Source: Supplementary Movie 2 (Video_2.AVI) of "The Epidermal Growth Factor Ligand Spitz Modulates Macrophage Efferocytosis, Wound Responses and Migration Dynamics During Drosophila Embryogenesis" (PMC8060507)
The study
The authors express activated forms of Spitz, an epidermal growth factor (EGF) ligand, in living Drosophila embryos and examine the behaviour of embryonic macrophages.

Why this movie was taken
To compare macrophages around an epithelial wound across genotypes. Three embryos are shown side by side: control (left), macrophage-specific sSpitzCS (middle) and macrophage-specific Spitzsec (right). Both variants are active without Rhomboid cleavage; sSpitzCS also lacks the palmitoyl group that normally restricts diffusion. Macrophages express GFP (Srp-GAL4 and Crq-GAL4 drivers), shown in greyscale; the epithelium is unlabelled. Dark round vacuoles inside macrophages are used in the paper as a sign of engulfed apoptotic cells. The ventral midline of stage 15 embryos is shown as maximum projections of spinning disk z-stacks (about 20 µm deep, 1 µm steps). The first frame, marked -2 min, is before laser ablation of the ventral epithelium; later frames are 2 min apart, to 60 min. Scale bars 10 µm.

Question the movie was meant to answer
How do macrophages behave before and after a laser wound, and does this differ between the three genotypes?

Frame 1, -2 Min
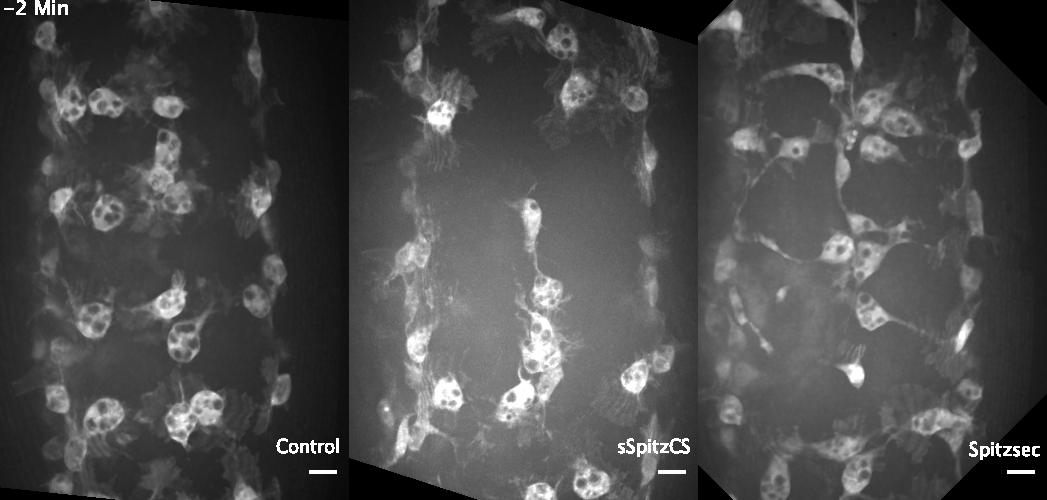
Drosophila embryonic macrophages (hemocytes) patrol the thin space between the ventral epidermis and the nerve cord, crawling on broad lamellipodia and engulfing cells that die during development. By stage 15 in wild-type embryos they have normally spread from the midline into lateral lines, held apart partly by contact repulsion. A laser wound in the unlabelled epithelium would normally draw them in, with hydrogen peroxide among the known early cues. The experiment asks whether macrophages that make active Spitz, and so may flood their own surroundings with EGF signal, still patrol and respond normally.

No wound exists yet, so this is the baseline. Control macrophages are spaced across the midline, lateral lines and territory between, with plump bodies, faint fan-like lamellipodia and several dark vacuoles each, consistent with earlier clearance of apoptotic cells. The sSpitzCS macrophages are also vacuolated, but many crowd into a chain along the midline, leaving much of the ventral surface unoccupied. Spitzsec macrophages look most altered: many are stretched or spindle-shaped, with long thin processes that reach toward neighbours, though several still carry vacuoles. Secreted Spitz may be changing adhesion, polarity or guidance, but one embryo per genotype cannot separate that from ordinary variation.

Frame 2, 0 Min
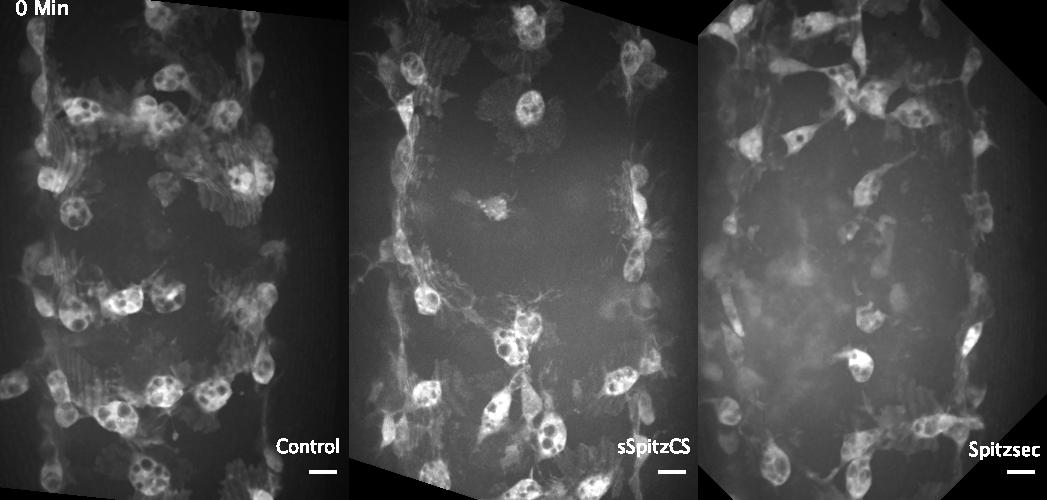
The epithelium has now been wounded, and macrophages already turn toward the damage in control and sSpitzCS, although few bodies have moved in. Control cells on both flanks spread broad, ribbed lamellipodia facing the emptier centre. In sSpitzCS, lateral-line cells send fans and spikes inward, one of them reaching toward the midline pair, so cytoskeletal polarity probably changes before bulk migration.

The sSpitzCS midline chain loosens but persists: a vacuolated pair and three cells behind it remain linked by short processes. Only its lead cell is missing from the chain, and a small, ragged, punctate body now sits near that place, probably the same cell damaged by the laser. Cells on both sides shift together by some 6-8 µm, so part of the rearrangement is tissue movement.

In Spitzsec, at least two vacuolated macrophages at the centre disappear, leaving specks and diffuse haze, while a cell below them loses its long process and becomes ragged. Laser destruction explains this better than retraction alone. This embryo therefore begins with fewer intact macrophages beside its wound. Several lower and lateral cells barely move.

A longer ablation gap is possible, so speeds cannot yet be compared.

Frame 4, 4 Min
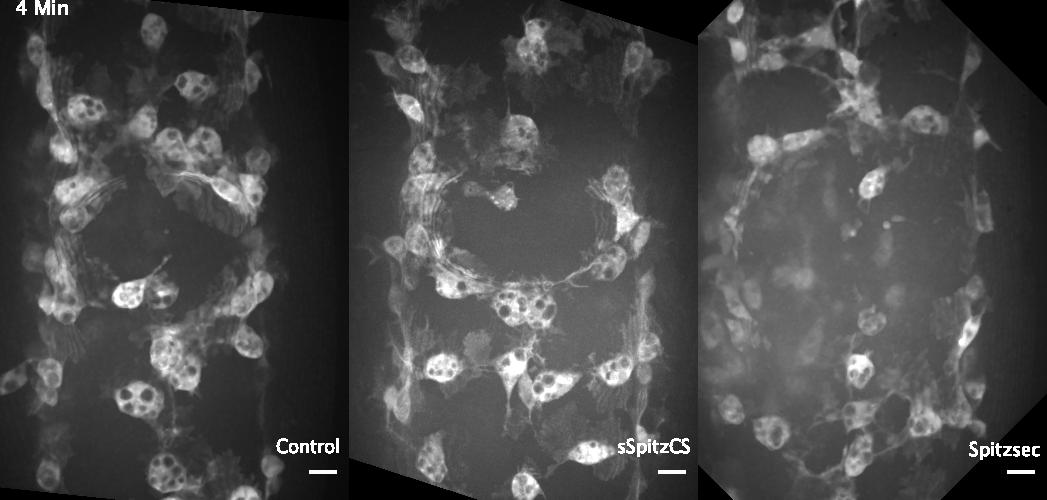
Control and sSpitzCS macrophages now move toward the wounds, within four minutes, which fits a fast damage cue such as hydrogen peroxide, an early attractant at Drosophila embryonic wounds (PMC3629559), though nothing here identifies it. Around the sSpitzCS wound, cells close in from several sides: the midline pair advances about 8 and 14 µm, or 2-3.5 µm/min, and the cell above the wound about 9 µm. Their ribbed lamellipodia join into an arc running along the lower margin, probably supported by bundled cytoskeleton. The ragged body inside barely moves, supporting the idea that it is damaged.

Control cells also gather around an open centre, and one bright cell extends a process into it. The bodies remain full of vacuoles, so earlier engulfment does not prevent this early response.

Spitzsec macrophages form a less complete ring. Some lower cells move inward and a process lengthens along one flank, but central cells mostly round up or stay put. Weaker polarisation, fewer nearby healthy cells or a larger wound could each explain this, so an impaired response to damage is not yet established.

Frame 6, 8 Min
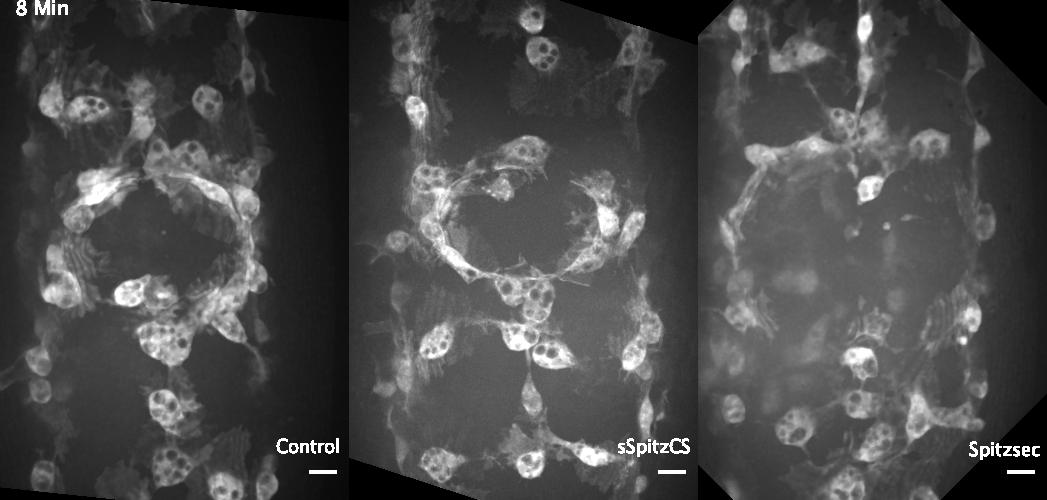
Recruitment now shifts from rapid approach to crowding at the wound edge, with control and sSpitzCS macrophages forming almost complete rings. In sSpitzCS, the leading midline pair still advances about 5 and 8 µm in four minutes, but this is slower than its 2-3.5 µm/min before. The two cells behind keep coming at nearly 3 µm/min, each closing about 11 µm, and meet the pair. The front cells put small spikes and thin sheets into the gap but keep their bodies outside it. Adhesion to the margin or a lack of crawlable surface may hold them back, since an attractant alone would not explain slowing in front while followers continue. A cell above spreads an arm around the flank as the ragged body's tail shrinks; uptake is not visible.

In control, aligned lamellipodia bridge the upper margin, and the process probing the centre retracts.

Spitzsec cells also respond: an arc thickens along one upper flank, and several lower cells raise ribbed lamellipodia facing the open area. This argues against blindness to the wound, although the ring remains sparse around a larger gap.

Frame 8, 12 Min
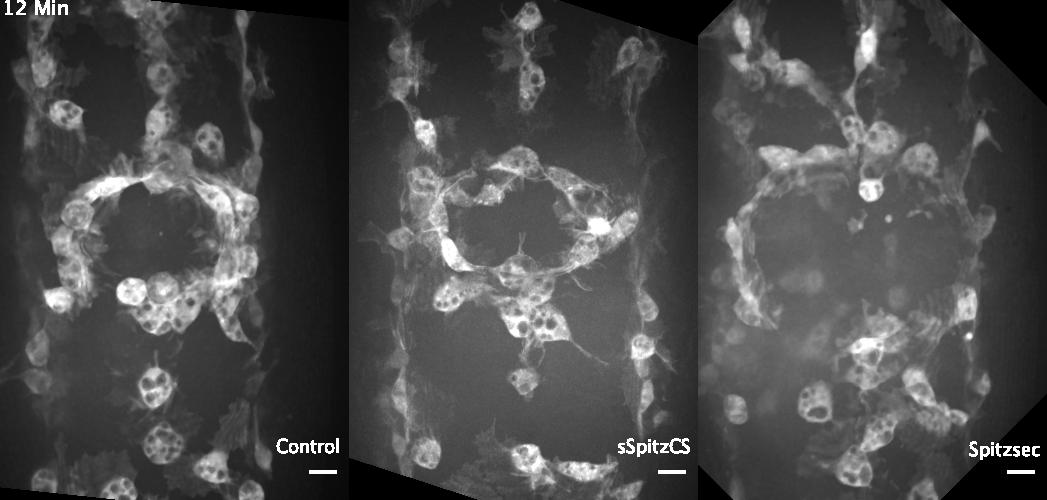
Recruitment now runs in two tiers: front-line macrophages hold the wound edge while cells behind catch up and pack against them. In control, a vacuolated midline cell moves about 9 µm to join the two rounded cells at the lower margin, slowing as it arrives, and another above closes by roughly 13 µm. Yet a nearby cell drifts laterally, so attraction is not uniform. The ribbed lamellipodia on one flank shrink as their bodies compact, probably as cells trade exploration for adhesion and pulling.

In sSpitzCS, one follower covers about 17 µm at some 4 µm/min, and neighbouring cells close the upper flank of the ring. The ragged body now touches that ring, but uptake is still not clear.

Spitzsec cells below the wound finally advance, two by about 11 µm, while an arm lengthens down one flank. Individual speeds thus overlap control, so the incomplete ring more likely reflects delay, fewer available cells or a larger gap than an inability to migrate.

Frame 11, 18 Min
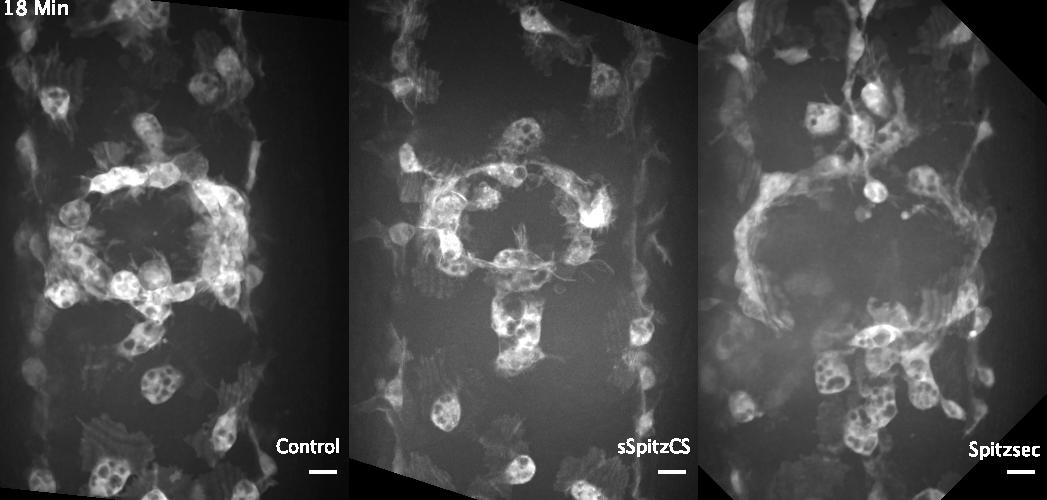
Recruitment continues, but the early rings are now consolidating as latecomers arrive along the midline. In control, two vacuolated macrophages below the wound advance about 19 and 21 µm, over 3 µm/min, while bodies spread along the lower margin and close its gap. The ring crowds into overlapping layers, with short protrusions probing the opening. One upper midline cell instead wanders sideways, so the cue does not capture every cell.

In sSpitzCS, an upper midline macrophage covers about 19 µm, and cells below stack into a column behind the occupied edge. The control and sSpitzCS openings narrow alike, from about 54 by 37 to 49 by 32 µm and from 50 by 39 to 44 by 31 µm, perhaps carried by closing epithelium or filled by arriving macrophages. The ragged body inside rounds up but keeps its bright puncta from frame to frame, so it is the same body and not a newly arrived macrophage. Whether it is recovering or dying stays open.

In Spitzsec, the flank arc becomes smoother and thicker, and aligned lamellipodia link the lower cluster to the opposite flank. Cells still approach, but the larger ring remains open, and the tethered round cell above it stays put.

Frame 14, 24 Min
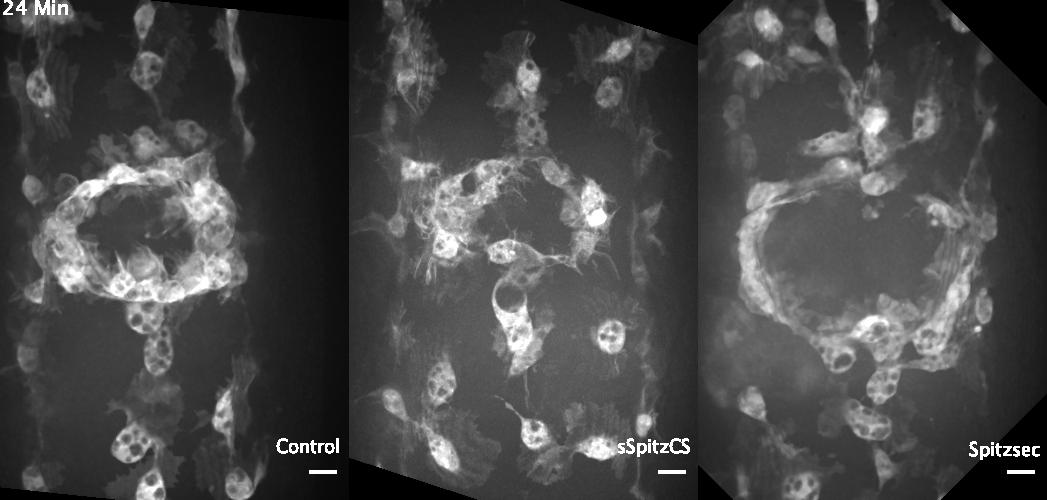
Late recruitment now nearly completes the Spitzsec ring: the flank arc joins the lower cluster by about 22 minutes, as one lower macrophage advances and packs against it. This favours delay or a larger wound over failed recruitment. A gap persists along the upper margin, and the opening still spans about 70 µm, against 40-46 µm in the others.

In control, the ring thickens inward and its opening narrows only slightly. A midline follower closes about 11 µm by 22 minutes, then stops on touching the column, as expected if contact ends its migration. Lower-margin cells raise longer spikes, probably probing debris or the wound surface.

In sSpitzCS, an upper midline cell advances about 20 µm, while another leaves the lateral line for the midline. The inner body joins the spiky upper flank with its puncta still distinct, so attachment is clear but uptake is not. Behind the ring, a hooked macrophage is open on one side of a dark space at 20 minutes and surrounds it with a complete rim by 22. The space is roughly 10 µm across and no brighter than its surroundings, so it holds no detectable GFP-positive cargo. Closure of a phagocytic cup or swelling of a vacuole could both produce it.

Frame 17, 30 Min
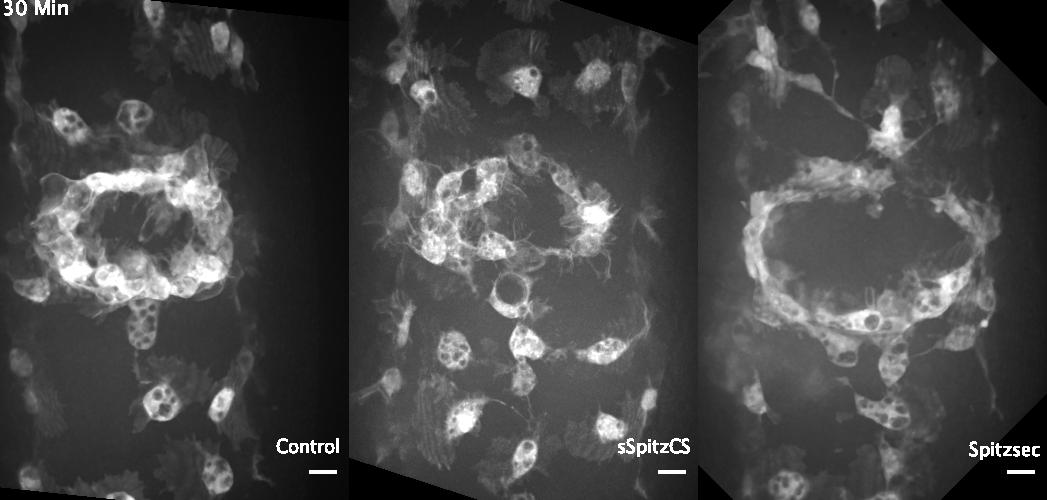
The Spitzsec macrophages now line most of the missing upper margin, leaving only a break on one upper flank. The midline cluster supplies them: within two minutes its lowest cells, apparently including the stalled round one, flatten along the edge, while the bright cell above stays put on long tethers. The opening flattens without narrowing in width, so the ring is maturing, not closing the wound.

In control, recruitment continues: two vacuolated cells above close in by about 15 µm. A midline follower below covers a similar distance in a burst, then pauses short of the column, so crawling is intermittent. The layered ring tightens slightly.

In sSpitzCS, an upper midline cell docks on the ring. The hooked macrophage detaches from the cell behind and keeps a complete rim around its 10 µm dark space, favouring a giant vacuole over a still-open cup. If it holds engulfed debris, that material lacks GFP. Several macrophages behind trade contacts without advancing, perhaps beyond strong attraction.

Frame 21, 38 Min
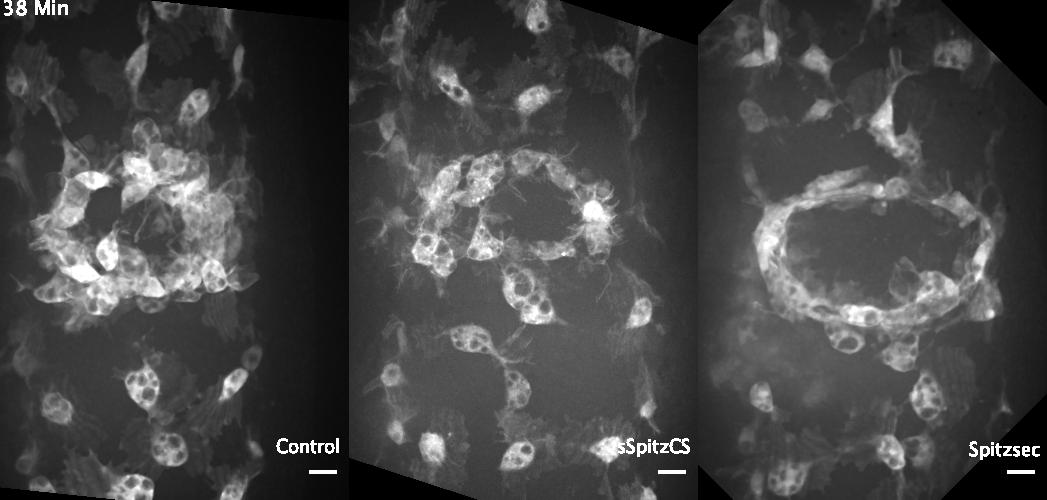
The control ring loosens from a smooth, layered rim into a crowded cluster: upper macrophages bunch inward and one lower-margin cell leans into the opening, leaving ragged gaps. The wound floor may now offer enough adhesion or debris to draw cells off the edge, though closing epithelium could also carry them in. Above, two followers join, while the midline cell below advances about 12 µm, then drops back, arguing against steady attraction.

Spitzsec macrophages close the last upper break, making a continuous but thin ring. Its opening narrows only slightly, and one lower-margin cell bulges inside.

In sSpitzCS, the ring barely changes. The giant vacuole stretches as its macrophage reaches the ring, then looks smaller and crossed by GFP-positive strands, suggesting remodelling or fission, although overlapping z-planes could mimic this. Behind it, two macrophages share an aligned process; one moves toward the wound, the other about 6 µm away, resembling contact repulsion. A third travels about 18 µm outward, showing that motility continues without capture.

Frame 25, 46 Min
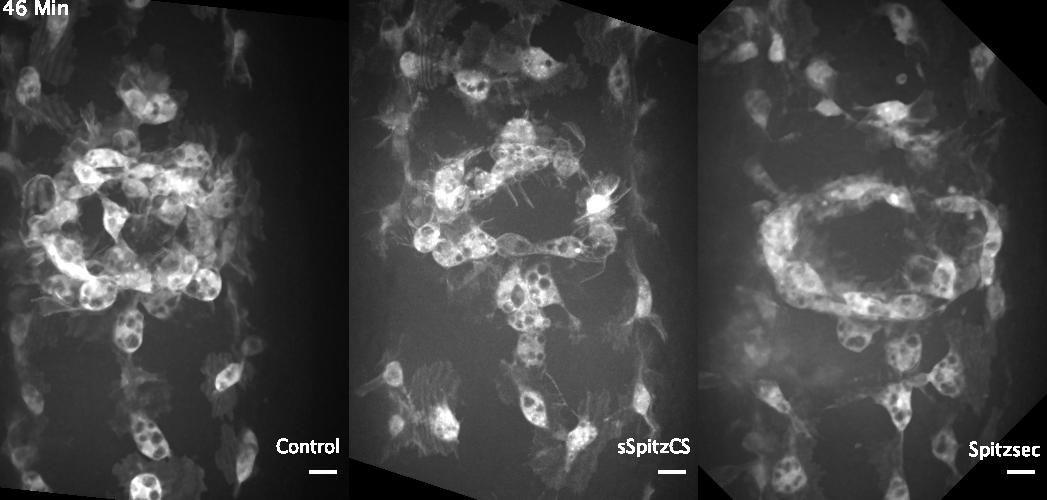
Macrophages are still being recruited 46 minutes after wounding in all three genotypes. Vacuolated midline followers cover about 21 µm in control, 20 µm in sSpitzCS and 18 µm in Spitzsec over eight minutes, so these followers give no sign that either Spitz variant slows late migration. In sSpitzCS, the two macrophages that seemed to repel now both join the column and are in contact, so the wound cue may have overridden a brief repulsion. The giant vacuole is again a single, spindle-shaped space, so its apparent division was probably overlap or deformation by neighbours. Meanwhile cells on one flank draw back along the margin, and the sSpitzCS opening widens from about 37 to 42 µm. Macrophages, not only epithelium, therefore set its outline.

In control, the cell leaning into the opening stays put until about 42 minutes, then moves roughly 11 µm inward, still tethered to the rim. Such sudden entry suggests active crawling, probably over the wound floor, more than slow carriage by epithelium.

Spitzsec macrophages spread inward, broadening the flank band while its outer outline barely shrinks. Their last upper break reopens, so the ring's contacts remain labile, not sealed.

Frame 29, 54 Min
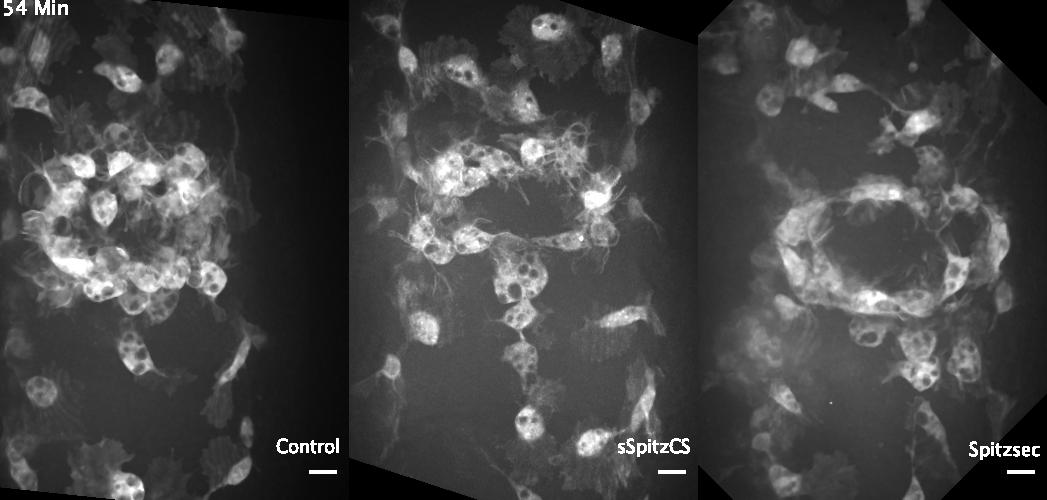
Some macrophages now disengage while others keep arriving, so attraction and dispersal coexist. In sSpitzCS, the front pair presses about 5 µm closer to the ring, but the column behind comes apart. Its lowest cell advances until 48 minutes, then backs away by roughly 10 µm; the one ahead follows from 50 minutes, leaving thin tethers between bodies. This restores contact repulsion as a plausible explanation, though a weakening cue would also fit. A macrophage beside the midline still covers about 36 µm toward wound level, over 4 µm/min, so motility remains strong. The giant vacuole becomes smaller and rounder, through either shrinkage or reshaping.

In control, a midline follower advances about 30 µm, fastest at first, while an upper cell near the ring turns away. The cell inside the opening rounds up as others crowd around it, consistent with a halt on the wound floor.

Spitzsec macrophages rebridge the upper break. One inner-margin cell extends an arm across the opening, partitioning off a side pocket, so these cells can also extend over the wound floor.

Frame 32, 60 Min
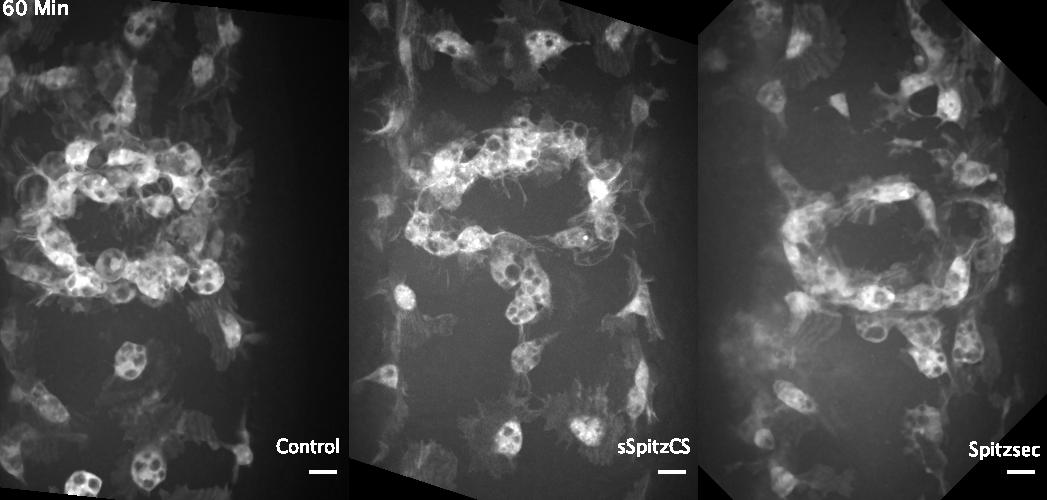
At an hour, macrophages still hold all three wound edges while contacts redistribute those outside. In sSpitzCS, a lateral macrophage travels about 11 µm toward wound level, then reaches a 20 µm process to the midline column, apparently touching it; by the next view the process is gone and its body has rounded up and moved about 3-5 µm outward. That sequence is this movie's best sign of contact repulsion. An upper midline cell docks, yet the opening widens to nearly 50 µm as flank cells stay drawn back along the margin.

In control, a lower midline cell nears the ring, then drops back by about 8 µm, as an upper one closes in. The inner cell joins the upper rim. It left the lower rim earlier, so it has crossed the opening, and its halt inside was temporary.

In Spitzsec, an upper-margin arm extends alongside the side pocket, but the ring itself hardly narrows in these six minutes and followers stay packed below. Overall, both Spitz embryos recruit and retain macrophages despite vacuole loads; Spitzsec's slower assembly, and a larger ring that is thin for its length, could reflect its wound rather than genotype.

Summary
Embryonic macrophages normally patrol beneath the ventral epidermis, clearing dying cells, until damage signals redirect them. Before wounding (-2 min), control macrophages were spaced out and vacuolated, many sSpitzCS cells formed a midline chain, and many Spitzsec cells were stretched with long processes. At 0 min the sSpitzCS chain had loosened but persisted, while central Spitzsec macrophages were replaced by debris. Control and sSpitzCS cells faced the wound with lamellipodia from 0 min and formed nearly complete rings by 8 min, as front cells slowed at the edge. Spitzsec cells were rounder and sparser around a larger gap; lower cells advanced by 12 min and the ring was nearly complete by 24 min. Followers arrived in bursts, often along the midline, and packed behind the front. From 34-38 min, some control and Spitzsec cells moved into the opening, while others outside backed away. At 60 min all three wounds kept their macrophages. No ring closed. The control opening narrowed from about 66 by 43 µm (8 min) to 41 by 28 µm (38 min), and the Spitzsec one from about 80 by 58 µm (18 min) to 60 by 32 µm (60 min). The sSpitzCS opening instead widened again, from about 35 to nearly 50 µm after 30 min, as flank macrophages drew back. Macrophage rings are therefore a poor measure of epithelial healing.

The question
Partly. Macrophages in all three embryos were vacuolated before wounding, and all reached and held the wound (8, 24 and 60 min). Late followers covered similar distances in each, about 18-21 µm between 38 and 46 min. Active Spitz made by macrophages therefore does not abolish wound recruitment. Neither Spitz embryo fully matches control. At 18-38 min the sSpitzCS band covered about 70% of the control band's projected area, catching up by 60 min. The Spitzsec ring assembled later (24 versus 8 min); its band reached an area like control's but was spread along a longer edge, so at 38 min it was about 11 µm deep against 16 µm. These differences fit somewhat reduced recruitment, but projected area is not a cell count and layers overlap. They cannot be assigned to genotype: one wounded embryo is shown for each, the Spitzsec opening was larger, and the laser removed some of its nearby macrophages. The stretched Spitzsec shape is also weak evidence: in the paper's unwounded movie, the most elongated cells are only slightly longer than in control and similar in both Spitz embryos.

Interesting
First, front macrophages slow at the wound edge by 8 min, yet one control cell later crosses the opening, leaving the lower rim after 42 min and joining the upper rim by 58 min. The floor may gain matrix or debris that supports adhesion. The timing is clear, the cause a guess, and a projection cannot show the depth at which it crawls. Labelling epithelium and matrix, and perturbing integrins, would test it.

Second, one sSpitzCS macrophage closes around a dark space about 10 µm across between 20 and 22 min, which persists and later shrinks or reshapes. It could be a fused phagosome or a large engulfed cell; it holds no detectable GFP. It is probably not a Spitz effect, since a control macrophage in the unwounded movie carries a space about 8 µm across for over 20 min, which also shrinks. Apoptotic and lysosomal reporters with finer z-steps would show its contents.

Third, macrophages behind the ring repeatedly touch, part and back away, most clearly in sSpitzCS at 54-60 min. A touching midline pair also separates in the unwounded control, and contact repulsion is known to space these cells during dispersal (PMC4398973). It may space followers despite attraction. Confidence is moderate, since a fading cue could also explain it. Tracking collisions with a microtubule marker, and comparing reversals with and without contact, would test it.

